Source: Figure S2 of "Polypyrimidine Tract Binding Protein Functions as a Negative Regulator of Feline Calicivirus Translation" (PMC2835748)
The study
The authors ask what the host RNA-binding protein PTB does in the life cycle of feline calicivirus (FCV), using RNA-binding assays, translation assays, knockdown, mutant viruses and imaging of infected feline kidney (CRFK) cells.

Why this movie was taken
It follows two fluorescent proteins in the same living cells during infection. CRFK cells were transfected with GFP-PTB (green) and DsRed2-Nuc (red), which is DsRed2 fused to three copies of the SV40 large T-antigen nuclear localization sequence, a general reporter for nuclear-targeted protein. After 24 h they were infected with FCV Urbana (m.o.i. 2) and kept at 37°C, 5% CO2. Confocal images were taken every 5 min, each channel separately. The unlabelled panels appear to be green (left), red (middle) and merge (right). No clock is printed; the start time after infection and the scale are not given. Some file frames are repeats. No uninfected control is shown.

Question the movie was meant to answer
Does the location of PTB change during FCV infection, and is any change particular to PTB or shared with another nuclear-targeted protein?

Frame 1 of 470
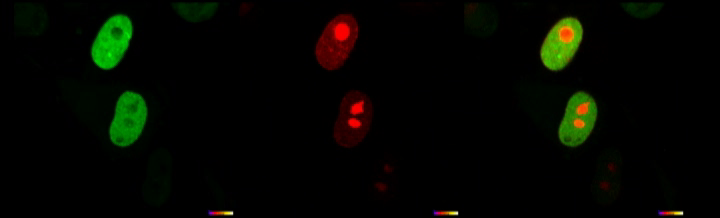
These CRFK cells carry two nuclear proteins that answer different questions. PTB is an RNA-binding splicing regulator, known from other work to shuttle between nucleus and cytoplasm while residing mostly in the nucleus. DsRed2-Nuc has no comparable RNA-regulatory role; its SV40 signals engage importins, and as DsRed2 forms tetramers too large to diffuse readily through nuclear pores, its location reports import and an intact nuclear barrier. FCV is a positive-strand RNA virus that replicates in the cytoplasm, where PTB could meet viral RNA. If PTB alone leaves the nucleus, its own trafficking or retention has changed; if both leave, import or the barrier has probably failed more generally.

For now both proteins are held in the nucleus. In the two brightest cells, GFP-PTB fills the nucleoplasm and is depleted from the nucleoli, with almost none in the cytoplasm. DsRed2-Nuc concentrates in those same nucleoli, probably because its basic signals bind RNA there, with a weaker nucleoplasmic pool. A small PTB focus in the upper nucleus could be a perinucleolar-type body, though it sits apart from the visible nucleolus. The lower nucleus has two small pockets poor in both proteins, of uncertain identity. Smooth nuclear outlines show no overt damage, but this frame cannot tell whether infection has begun.

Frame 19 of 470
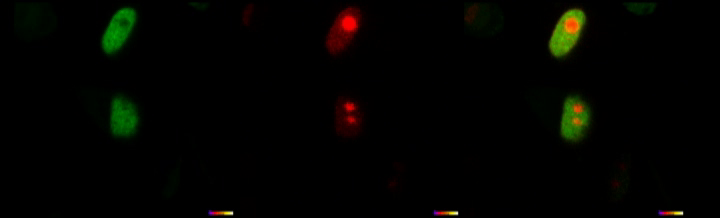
Both proteins are still held in the nucleus, so neither PTB export nor leakage across the nuclear barrier is visible yet. GFP-PTB still fills the nucleoplasm with no matching cytoplasmic gain, and DsRed2-Nuc stays concentrated in the nucleoli.

The nuclei do look progressively narrower and softer-edged, especially the lower one, where the PTB-poor nucleolar areas fade and the DsRed2-Nuc nucleoli look smaller. Because both reporters and the dim third cell change together, the optical section is probably sliding toward the nuclear caps. Early rounding or shrinkage of infected cells could contribute by lifting or reshaping the nuclei, but one plane cannot separate these. The merge seems to lag the single channels, so it is a poor guide to timing.

The upper cell's PTB focus persisted through most of the interval, which fits a stable nuclear body rather than a passing fluctuation. Its loss at the end is more likely a change of plane than disassembly.

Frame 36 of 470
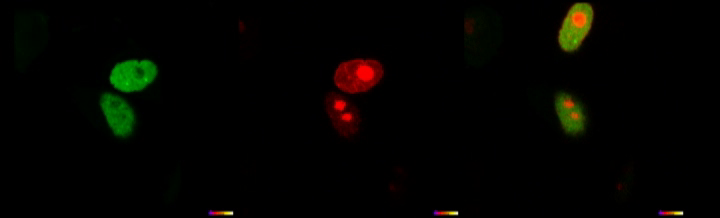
Both proteins are predominantly nuclear, but the upper cell has moved abruptly, and both may have escaped briefly just before. Its nucleus, recognisable by the single large nucleolus, stays near its old place for most of the interval, then swings round almost against its neighbour within one image step. The neighbour and the dim cells barely shift, so this is the cell moving, not the stage. Release of an adhesion followed by retraction would fit, since faint cytoplasmic PTB shows the cell still stretched to a corner beside the neighbour; an unrecorded gap could exaggerate the speed.

In the image before the swing the nuclear edge crinkles, and a faint haze of both PTB and DsRed2-Nuc lies off one nuclear pole; it is gone one image later. Transient local envelope ruptures are reported in apoptotic stress elsewhere (PMC7184752), but movement during scanning could also smear both. The moved nucleus is notched, with DsRed2-Nuc along its rim and in fine internal lines, probably envelope folds formed as tension fell.

The upper cell's PTB foci and the lower cell's PTB-poor nucleoli have returned, supporting a focal shift over progressive shrinkage for the earlier softening. The merge still shows the old position, confirming its lag.

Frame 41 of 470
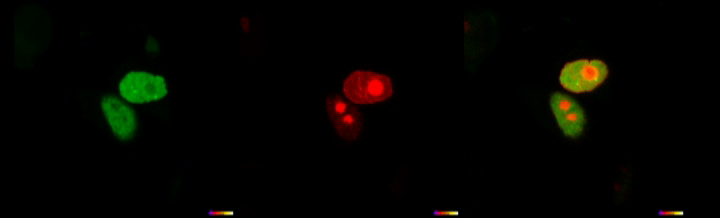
The upper cell holds its new place, and both proteins remain predominantly nuclear. Its nucleus now creeps only slightly and keeps a notch in its margin, while faint cytoplasmic PTB still draws out to a corner beyond the neighbour, so the cell is still anchored on that side rather than fully released. The merge, which runs about two images behind, has caught up past the jump and replays the crinkled edge and the haze off one nuclear pole, most obvious there as DsRed2-Nuc. The haze has not come back and neither reporter builds up outside, so any envelope breach was brief and resealed; protein awaiting import or movement during scanning could still explain it.

A weak GFP-PTB patch lies near the upper cell without visible DsRed2-Nuc. A similar patch touched this nucleus just before the swing, so it may be a cell fragment or a dim neighbour rather than exported PTB, since the neighbouring bright nuclei have not lost PTB.

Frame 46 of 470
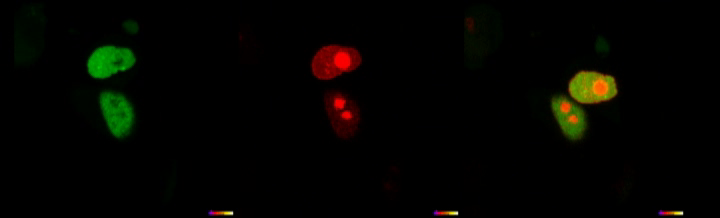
The upper cell now lets go and rounds up, and neither reporter leaves its nucleus. Its nucleus creeps slightly for most of the interval, then shifts abruptly away from its neighbour, which barely moves, by about as far as in the first jump. In the same step the faint cytoplasmic PTB loses its pointed corner and becomes a smooth rim around the nucleus, as expected when the last spread edge detaches and the cell body retracts. Infection-related rounding would fit, as the FCV LC protein rounds CRFK cells in other work (PMC8955107), but this frame cannot prove it.

The nucleus now has a waist beside the large nucleolus, where unequal cytoskeletal forces could pinch the softer nucleoplasm. The long internal DsRed2-Nuc line has faded to a few short strands, as if the envelope fold partly opened or left the plane. Even so, no DsRed2-Nuc appears outside, so this deformation causes no visible leak.

The weak GFP-PTB patch shifts in the same direction and sharpens. It may be mechanically linked to this cell, as an attached neighbour or part of its cytoplasm. It still lacks visible DsRed2-Nuc.

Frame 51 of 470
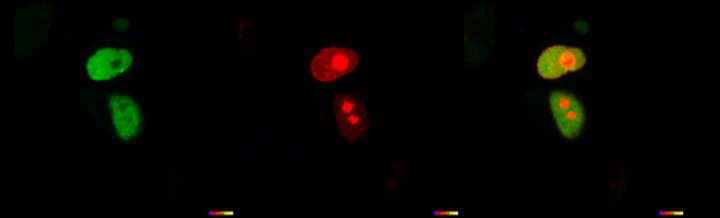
Both proteins are still held in the nucleus of a cell that is now rounded and loosely held. The upper nucleus moves out and then back while keeping its waist, and its faint cytoplasmic PTB stays a smooth rim, so wobbling of a mostly detached cell fits better than a spread cell tugged between firm attachments. The weak GFP-PTB patch ends up displaced with it again, strengthening the case for a mechanical link. The lower cell shifts the other way with its nucleoli in the same arrangement, but a dim cell shares about half of that small shift, so little of it is proven crawling.

The large jump in the merge is the earlier move arriving late. It shows DsRed2-Nuc lining the nucleus without an obvious break, probably at the envelope, with PTB confined inside. Fine DsRed2-Nuc strands are clearer again after fading, and the PTB-poor nucleolus has sharpened, so changing focus or reversible folding is likelier than lasting envelope remodelling. No infection-related redistribution of PTB is evident yet.

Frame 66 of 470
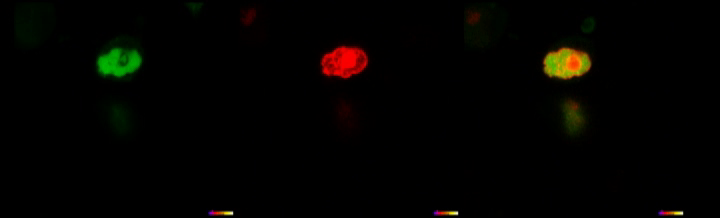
The upper cell's nucleus is now shrinking and crumpling, its first sustained structural change. Its single waist gives way to many lobes, and DsRed2-Nuc brightens along the rim and in internal strands, consistent with a slackened envelope folding inward as the nucleus loses volume. This weakens my earlier preference for focus changes or reversible folding. FCV triggers apoptosis in CRFK cells in other work, so early infection-related collapse is plausible, but rounding or stress could also do this.

Both proteins stay mostly nuclear. GFP-PTB becomes clumpier, and its nucleolar gap now has faint internal signal. A very weak GFP-PTB haze also borders the nucleus without matching DsRed2-Nuc; it could be the first PTB outside, but the weak neighbouring patch or out-of-focus light could explain it.

The lower nucleus dims abruptly and blurs in both channels, without cytoplasmic gain. It has probably left the focal plane rather than exported PTB, since another DsRed2-Nuc nucleus sharpens; lysis is less likely but not excluded.

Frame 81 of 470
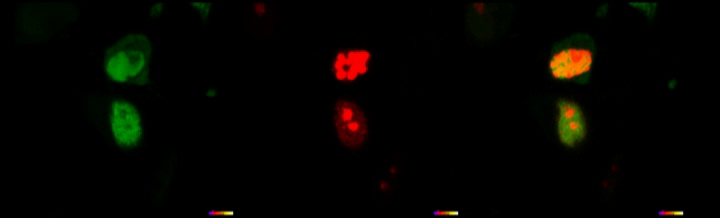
The upper cell now has PTB in its cytoplasm while DsRed2-Nuc stays with the collapsing nucleus: the first clear separation of the two reporters. GFP-PTB builds up steadily around the nucleus until it outlines the cell body, as nuclear PTB dims, which fits redistribution. The faint haze noted earlier was probably its beginning.

Meanwhile DsRed2-Nuc fills in its internal pattern, then contracts into compact lobes around a gap, probably binding condensing nuclear material. This looks like pyknosis and strengthens the case for apoptosis. PTB might escape through altered export, weakened retention or caspase cleavage, reported in apoptosis elsewhere. Selective leakage also remains possible: tetrameric DsRed2-Nuc is larger and probably tethered, so its retention does not prove an intact barrier.

The lower nucleus sharpens again with both nucleoli intact and PTB mainly nuclear, so its disappearance was focal, not lysis. Refocusing may help reveal the upper cytoplasm, but no comparably bright PTB surrounds this neighbour.

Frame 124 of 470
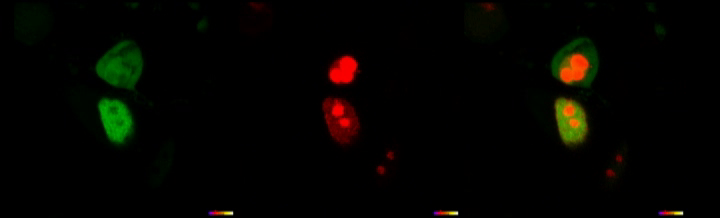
The upper cell's PTB is levelling between nucleus and cytoplasm, while its DsRed2-Nuc gathers into ever fewer compact masses. GFP-PTB outside the masses starts at about three times the cytoplasmic level and ends at about one and a half times, changing most quickly at first as the cytoplasm brightens. Such levelling fits lost nuclear retention or a leakier barrier better than strong one-way export, which should leave the nucleus depleted. The nucleus also shrinks by about a quarter in section.

DsRed2-Nuc first breaks into smooth globules, which then draw together and appear to merge into a lobed mass. It is probably coating condensing chromatin, as in late apoptosis, though this lacks a DNA label. Beside the mass, a crescent of nucleoplasm holds PTB with faint DsRed2-Nuc that stops short of the cytoplasm. So the envelope may still hold back the larger reporter, although binding or glow from the mass could mimic this.

The cell body stays whole, its outline smoothing, with no blebbing into fragments. The lower neighbour keeps PTB nuclear and its nucleoli intact, and its nucleoplasm slowly gains DsRed2-Nuc, so its import probably still works and the cells are not responding in step.

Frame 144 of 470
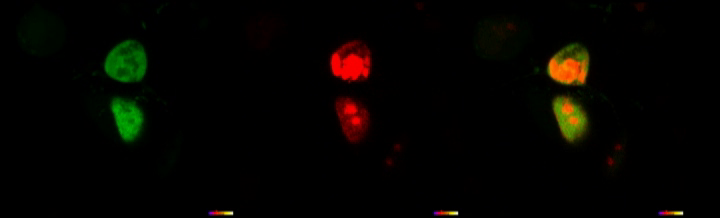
The upper cell's nuclear containment now fails for DsRed2-Nuc too, well after PTB began leaving. Its bright lobes first merge into one smooth, shrinking oval, with PTB outlining it and the cell body drawn out to points. Then, abruptly, DsRed2-Nuc appears outside that mass, and its haze soon reaches the cell outline already marked by PTB. Import failure alone would probably cause slower leakage, so a ruptured envelope, perhaps with loss of internal binding, fits better. This supports the earlier idea that the envelope still restrained the larger reporter. PTB's earlier exit was therefore selective in timing, but not necessarily virus-specific.

Dense DsRed2-Nuc patches also appear at the cell margin, beside the central mass. They could be nuclear fragments or released reporter binding cytoplasmic material; without a DNA label these look alike. The cell rounds as this happens, yet both proteins stay inside its outline, so the plasma membrane probably still holds. The lower neighbour keeps PTB nuclear and DsRed2-Nuc in its nucleoli.

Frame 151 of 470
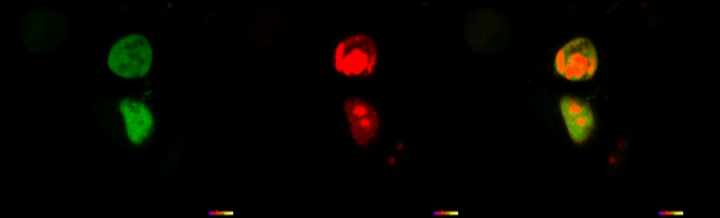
The upper cell is finishing its rounding, and its contents are settling into distinct bodies inside a still-closed outline. As its last corner retracts, the DsRed2-Nuc mass separates from the dense patch beside it, leaving a clear gap, while the patch on the opposite side stays discrete. Smooth-edged bodies that persist like this could be pieces of a fragmenting nucleus, but released reporter bound to cytoplasmic material remains possible, especially as the patches lie against the cell margin.

Diffuse DsRed2-Nuc remains throughout the rest of the cell, so the barrier loss has not been reversed. GFP-PTB stays spread through nucleus and cytoplasm and dims slightly. The neighbour does not dim comparably, arguing against general bleaching; rounding into a thicker shape, a focal shift or protein loss could contribute. With no halo of either protein outside, gross plasma-membrane rupture is not evident.

The lower neighbour still keeps PTB nuclear and DsRed2-Nuc in two intact nucleoli, showing no sign of following yet.

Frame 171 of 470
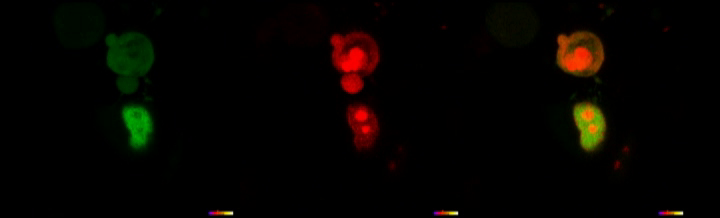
The upper cell has begun to bleb: its surface bulges beside one margin and the bulge slowly grows, then a larger, smooth-edged sphere abruptly appears on the side facing the neighbour. Both hold PTB and DsRed2-Nuc. In apoptosis elsewhere, actomyosin pressure pushes membrane off a weakened cortex, which fits here, though the cell also widens slightly, so late swelling could contribute. The sphere's fast appearance could also be a bleb drifting into focus, and one plane cannot show whether it is still attached.

Inside, one marginal DsRed2-Nuc patch joins the central mass and then thins, while the opposite one fades into the haze. My reading of them as persistent nuclear pieces is therefore weakened; loosely bound reporter dispersing fits better.

GFP-PTB keeps dimming, but the neighbour's does not. Proteolysis, leakage, dilution or acidification, which quenches GFP more than DsRed2, could each explain this.

The neighbour's nucleus becomes indented, as the upper one did early on, but still retains both reporters.

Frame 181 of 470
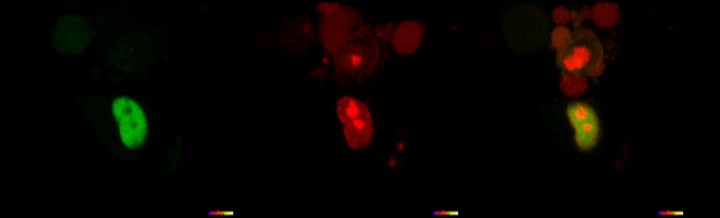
The upper cell passes from blebbing into late disintegration. After a brief pause, the sphere facing the neighbour disappears, small bodies fringe the cell, and several larger spheres surround it. One then appears as a dim balloon broader than the cell body. Such ballooning fits a membrane detached from its cortex and swelling with water, as in secondary necrosis elsewhere, though blebs may also fuse or drift through the plane.

As the blebs grow, diffuse DsRed2-Nuc thins in the cell body but remains in smooth-edged balloons, so cytosol has probably moved into or been diluted within closed membrane. Leakage elsewhere on the cell is likely but not directly visible. The central DsRed2-Nuc mass shrinks last; dispersal or a focal change could explain it.

GFP-PTB falls almost to background while the neighbour stays bright, so this is not general bleaching; leakage, proteolysis or acidification remain possible. The neighbour's outline sharpens and its indentation eases, weakening my earlier comparison with the upper cell's collapse. It still retains both reporters.

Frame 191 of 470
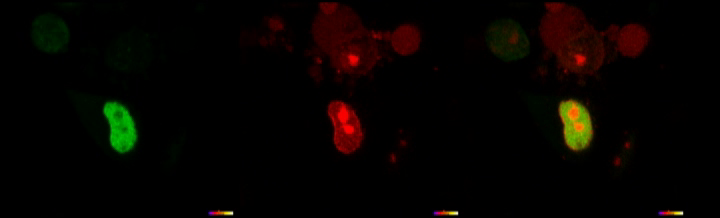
The upper cell is now largely a static remnant: its large balloons keep a nearly constant size and their diffuse DsRed2-Nuc, so swelling has slowed and some membrane probably remains sealed. The small central DsRed2-Nuc core also persists. The merge, catching up, shows the lobed mass giving way to this core within a dim halo, which fits either dispersal of the reporter or a shifted focal plane.

A weakly PTB-positive neighbour beside it moves away while the remnant hardly shifts, so this is not stage drift and the two are not firmly tethered. This is the dim cell that has lain to one side since the start, not the small PTB patch that once followed the upper cell. It has lately come into sharper view as a smooth, round body, with PTB throughout and DsRed2-Nuc in patches. Those may be nucleoli, or debris from the dead cell against it; it is too dim to judge whether PTB has redistributed there.

The lower cell creeps the same way and its nucleus is indented again, with DsRed2-Nuc along the rim. Its very faint cytoplasmic GFP-PTB shows no clear gain and its nucleoli remain intact, so this looks like reversible deformation rather than collapse.

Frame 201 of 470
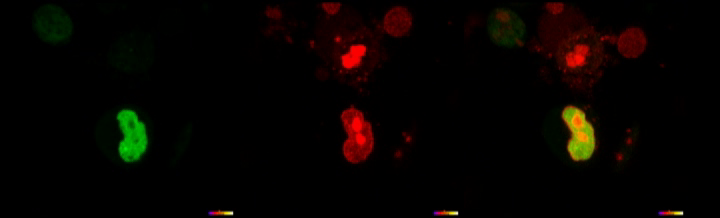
The lower cell now appears to be starting the sequence its neighbour went through: it rounds up and its nucleus buckles. Its faint cytoplasmic GFP-PTB, drawn out to a point at first, quickly takes on a rounded outline, as expected when adhesions release. The nuclear indentation then deepens and a second notch forms on the opposite side, with DsRed2-Nuc marking the folded rim, probably because tension on the envelope has fallen. This weakens my reading of reversible deformation. PTB remains strongly nuclear without a clear cytoplasmic gain. DsRed2-Nuc still fills both nucleoli and rises a little further in the nucleoplasm while nuclear PTB does not, so import probably still works and shape change again precedes any redistribution. Infection-driven apoptosis is likely but unproven.

In the dead cell, the lobed DsRed2-Nuc mass returns around the small core as the dim halo beside it thins and the broad balloon fades. The faint PTB body keeps its outline and the neighbouring nucleus stays equally sharp, so a focal shift is not the simplest reading; freed reporter rebinding condensed nuclear material would fit, though tilting of the remnant could contribute. GFP-PTB does not recover with it, so PTB has been lost or quenched there.

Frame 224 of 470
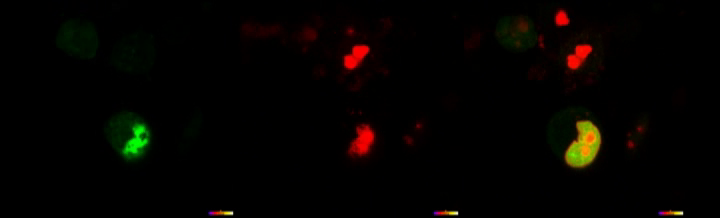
The lower cell now repeats the key step: its nucleus collapses and PTB enters the cytoplasm while DsRed2-Nuc stays behind. The nucleus first bends slowly into a deep kidney shape inside the rounded cell, keeping both reporters while the faint cytoplasmic PTB edges up only slightly. Then, within an image or two, GFP-PTB breaks into bright clumps around dark gaps, the nuclear section falls to little more than half, and cytoplasmic PTB doubles. The whole cell section contracts too, as in apoptotic volume loss, though a change of plane may exaggerate both. DsRed2-Nuc loses its rim and distinct nucleoli and becomes one ragged mass, with no matching cytoplasmic haze. The lagging merge still shows the earlier stage. PTB leaving first in a second cell makes the order look reproducible, probably through apoptotic chromatin condensation, though reporter size and tethering remain alternatives to PTB-specific trafficking.

In the dead cell, the remaining balloon dims and vanishes without obvious shrinkage, and the diffuse DsRed2-Nuc fades too, while the lobed mass stays bright and compact. Soluble reporter has probably leaked out, leaving the bound fraction, though the balloon could have drifted out of plane. Dense DsRed2-Nuc fragments beside it shift and cluster, probably as loose debris.

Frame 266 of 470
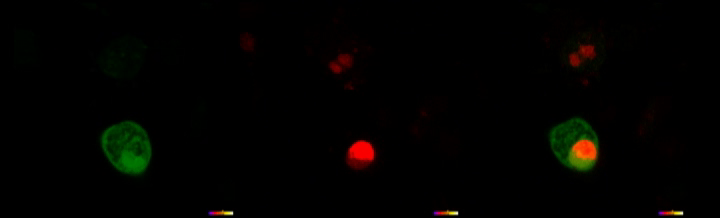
The lower cell's nucleus is separating into two compartments while its PTB drains away. Cytoplasmic PTB nearly doubles in the first third of the interval and then holds steady, whereas nuclear PTB falls by about half afterwards, ending at a little over twice the cytoplasmic level. Levelling again fits lost retention or a leakier barrier better than strong one-way export, but the later nuclear loss has no matching cytoplasmic gain, so breakdown, quenching or spread into unseen parts of the cell probably adds to it. The cytoplasmic PTB is uneven, with dark gaps that are probably vacuoles or organelles excluding it.

DsRed2-Nuc turns from a ragged, perforated mass into a smooth, dense cap as its gaps gather into one pale zone. PTB favours that zone and is depleted from the cap, so the cap is probably condensed chromatin binding the reporter. Faint DsRed2-Nuc fills the zone but stops at the cytoplasm, suggesting the envelope still restrains it. The nucleus becomes round yet stays at little more than half its section before the collapse, so it has shrunk as well as condensed.

In the dead cell, the DsRed2-Nuc lobes separate and later dim while the faint PTB outline keeps its size, so reporter loss is likelier than focal drift.

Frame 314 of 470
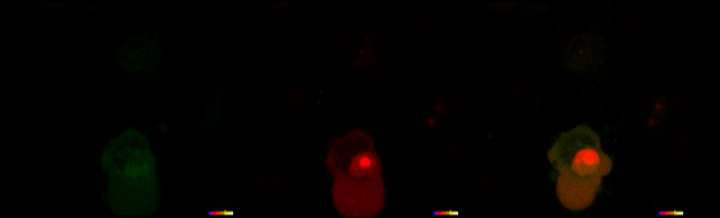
The lower cell now goes from slow redistribution to abrupt breakdown of its nucleus and surface. For most of the interval the cell section widens by about a fifth and PTB thins within it, but its summed PTB signal stays nearly constant, so this is mainly spreading rather than loss. The pale nuclear zone gives up most of its remaining excess and comes close to the brighter cytoplasm, while DsRed2-Nuc stays in its cap and that zone. The barrier thus still restrains one reporter long after most PTB has left.

The cell surface then sprouts small protrusions, probably blebs, before DsRed2-Nuc visibly escapes. One image later DsRed2-Nuc fills the cytoplasm and a large smooth balloon, and over the next images the cap falls to a small core. The merge catches a larger mass and smaller balloon, so release and swelling probably progress together. Envelope rupture with loss of binding fits best. In the upper cell release came well before blebbing, so that order is not fixed.

GFP-PTB then drops by about half within roughly a quarter of an hour, throughout the cell, while the balloon keeps most of its DsRed2-Nuc. That argues against wholesale leakage, but selective leakage, acidification, proteolysis or dilution could each explain it. The dead cell's DsRed2-Nuc lobes fade almost completely.

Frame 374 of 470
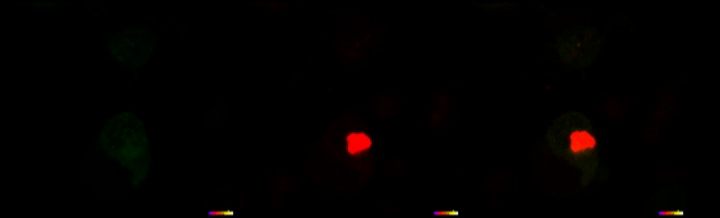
The lower cell now loses its soluble contents, while DsRed2-Nuc returns to its nuclear remnant. The balloon swells a little further and GFP-PTB almost disappears from it first, persisting faintly in the cell body, most strongly beside the nuclear remnant, where it is probably bound or trapped. DsRed2-Nuc then fades from the balloon without obvious shrinkage, so leakage through a permeabilised membrane fits better than bursting, as in secondary necrosis elsewhere. Because GFP-PTB is smaller than the DsRed2 tetramer, size-dependent leakage could explain this order, although acidification or proteolysis remain possible.

As the balloon dims, the small DsRed2-Nuc core regrows over about half an hour into a bright, lobed mass while the surrounding cell keeps its outline, as happened in the dead neighbour. Ion changes or loss of soluble competitors may let the basic reporter rebind condensed chromatin. This late nuclear signal is probably binding, not renewed import. PTB does not return with it.

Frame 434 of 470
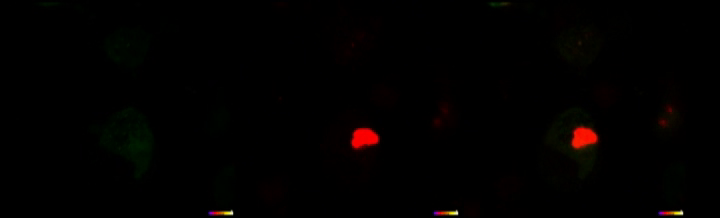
The lower cell is now a nearly inert corpse, and its two reporters have reached opposite ends: DsRed2-Nuc stays locked in the nuclear remnant while only a trace of PTB remains. The DsRed2-Nuc mass stays bright and compact throughout, only flattening and turning slightly, which probably reflects passive settling or a small tilt. The last faint DsRed2-Nuc in the cell body thins further, as expected if the soluble fraction has leaked away and the rest is tightly bound, probably to condensed chromatin. The remaining GFP-PTB keeps the old cell outline and fades little, if at all, so it is probably trapped or bound, though autofluorescence could contribute. The first dead cell stays just as faint.

A dim neighbour still shows paired DsRed2-Nuc spots, probably nucleoli, with a very weak GFP-PTB signal. They come and go with focus, but their persistence suggests that this nucleus has not collapsed. It is too dim to judge PTB redistribution there.

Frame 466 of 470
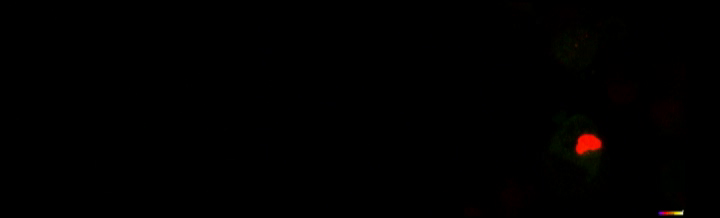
The lower cell has reached its end state. DsRed2-Nuc stays locked in the same compact, lobed remnant, which only shifts and tilts slightly, and a trace of GFP-PTB still outlines the corpse. The final loss of both single-channel signals is those panels ending, not protein loss, since the lagging merge still shows the remnant.

The dim neighbour keeps its paired DsRed2-Nuc spots until late, then they blur into a faint, broad patch. They have blurred and returned before, so focus is the likelier cause, but the movie ends too soon to exclude nucleolar dispersal, and my view that this nucleus is intact is less secure.

Overall, PTB left the nucleus well before DsRed2-Nuc in both bright cells, as their nuclei collapsed. That separates the two proteins in time, but with differing size and binding, and no uninfected control, it cannot show that infection specifically redirects PTB rather than apoptosis releasing it first.

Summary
PTB is held in the nucleus by import and RNA binding, while DsRed2-Nuc is held by import, its tetrameric size and probably binding to nucleolar and condensed nuclear material. As these CRFK cells die, the two forms of containment fail in sequence. Each image is held for about 2.5 file frames, so a file frame is worth about 2 min if no 5-min image was dropped; the merge runs two images behind.

Both reporters were nuclear at frame 1. A brief haze of both lay beside the upper nucleus at 34, and by 46 that cell had jumped twice and rounded. By frames 66–81 its nucleus crumpled and PTB entered its cytoplasm, nuclear PTB falling to about 1.5 times cytoplasmic by 124. DsRed2-Nuc escaped abruptly near 136, over two hours after PTB began leaving; blebbing and disintegration followed by 181.

The lower cell kept PTB nuclear and went on gaining nuclear DsRed2-Nuc until it rounded just after 191 and its nucleus buckled. PTB left abruptly near 221 as the nucleus shrank to little more than half its section. DsRed2-Nuc escaped near 309, almost three hours later, as the surface ballooned. By 374 the soluble reporters had largely gone, leaving DsRed2-Nuc on a compact remnant. Apoptosis passing into secondary necrosis fits, but no death marker was used.

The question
Partly. PTB does change location: it leaves the nucleus by frames 66–81 in the upper cell and by 224 in the lower cell, while DsRed2-Nuc stays behind. The change is therefore particular to PTB at first, but only temporarily: DsRed2-Nuc also escapes, near 136 and 309. PTB exit accompanies nuclear collapse. The only earlier hints are the transient haze of both reporters and a slight cytoplasmic rise in the lower cell shortly before collapse. PTB approaches an even spread rather than emptying the nucleus, which fits lost retention or a leakier barrier at least as well as directed export. In the paper's other movie, a cell infected with virus carrying a fluorescent LC protein shows viral signal first and PTB in its cytoplasm about three to four hours later, again with nuclear shrinkage and blebbing. That ties the change to infected cells, but PTB also moves to the cytoplasm in TRAIL-induced apoptosis without virus (PMC3857619). With two bright cells, no infection or death marker here and no uninfected control, the movie cannot separate regulated relocation from cell death.

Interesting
First, each cell rounds and its nucleus buckles before PTB visibly leaves (upper, frames 36–66; lower, 191–221). Lost cytoskeletal tension may be an early step of death. I am confident of the order, less of the cause. Image lamin, actin and a caspase reporter in infected and mock-infected cells, with and without caspase or myosin inhibitors.

Second, DsRed2-Nuc spreads through the dying cell, then brightens on the nuclear remnant (upper, 191–201; lower, 326–344). Its basic signals may rebind condensed chromatin as soluble contents change. I am moderately sure: surrounding structures keep their outline and sharpness, so focus is an unlikely sole cause. Test with a DNA dye, z-stacks, photobleaching and a red reporter lacking the localization signals.

Third, GFP-PTB fades from the lower cell's balloon before DsRed2-Nuc (309–374). Acidification, proteolysis or size-dependent leakage could explain this. The order is clear, the mechanism uncertain. Compare a pH-resistant tag, free fluorescent proteins of different sizes and PTB immunoblots, and add a dye reporting membrane permeability.

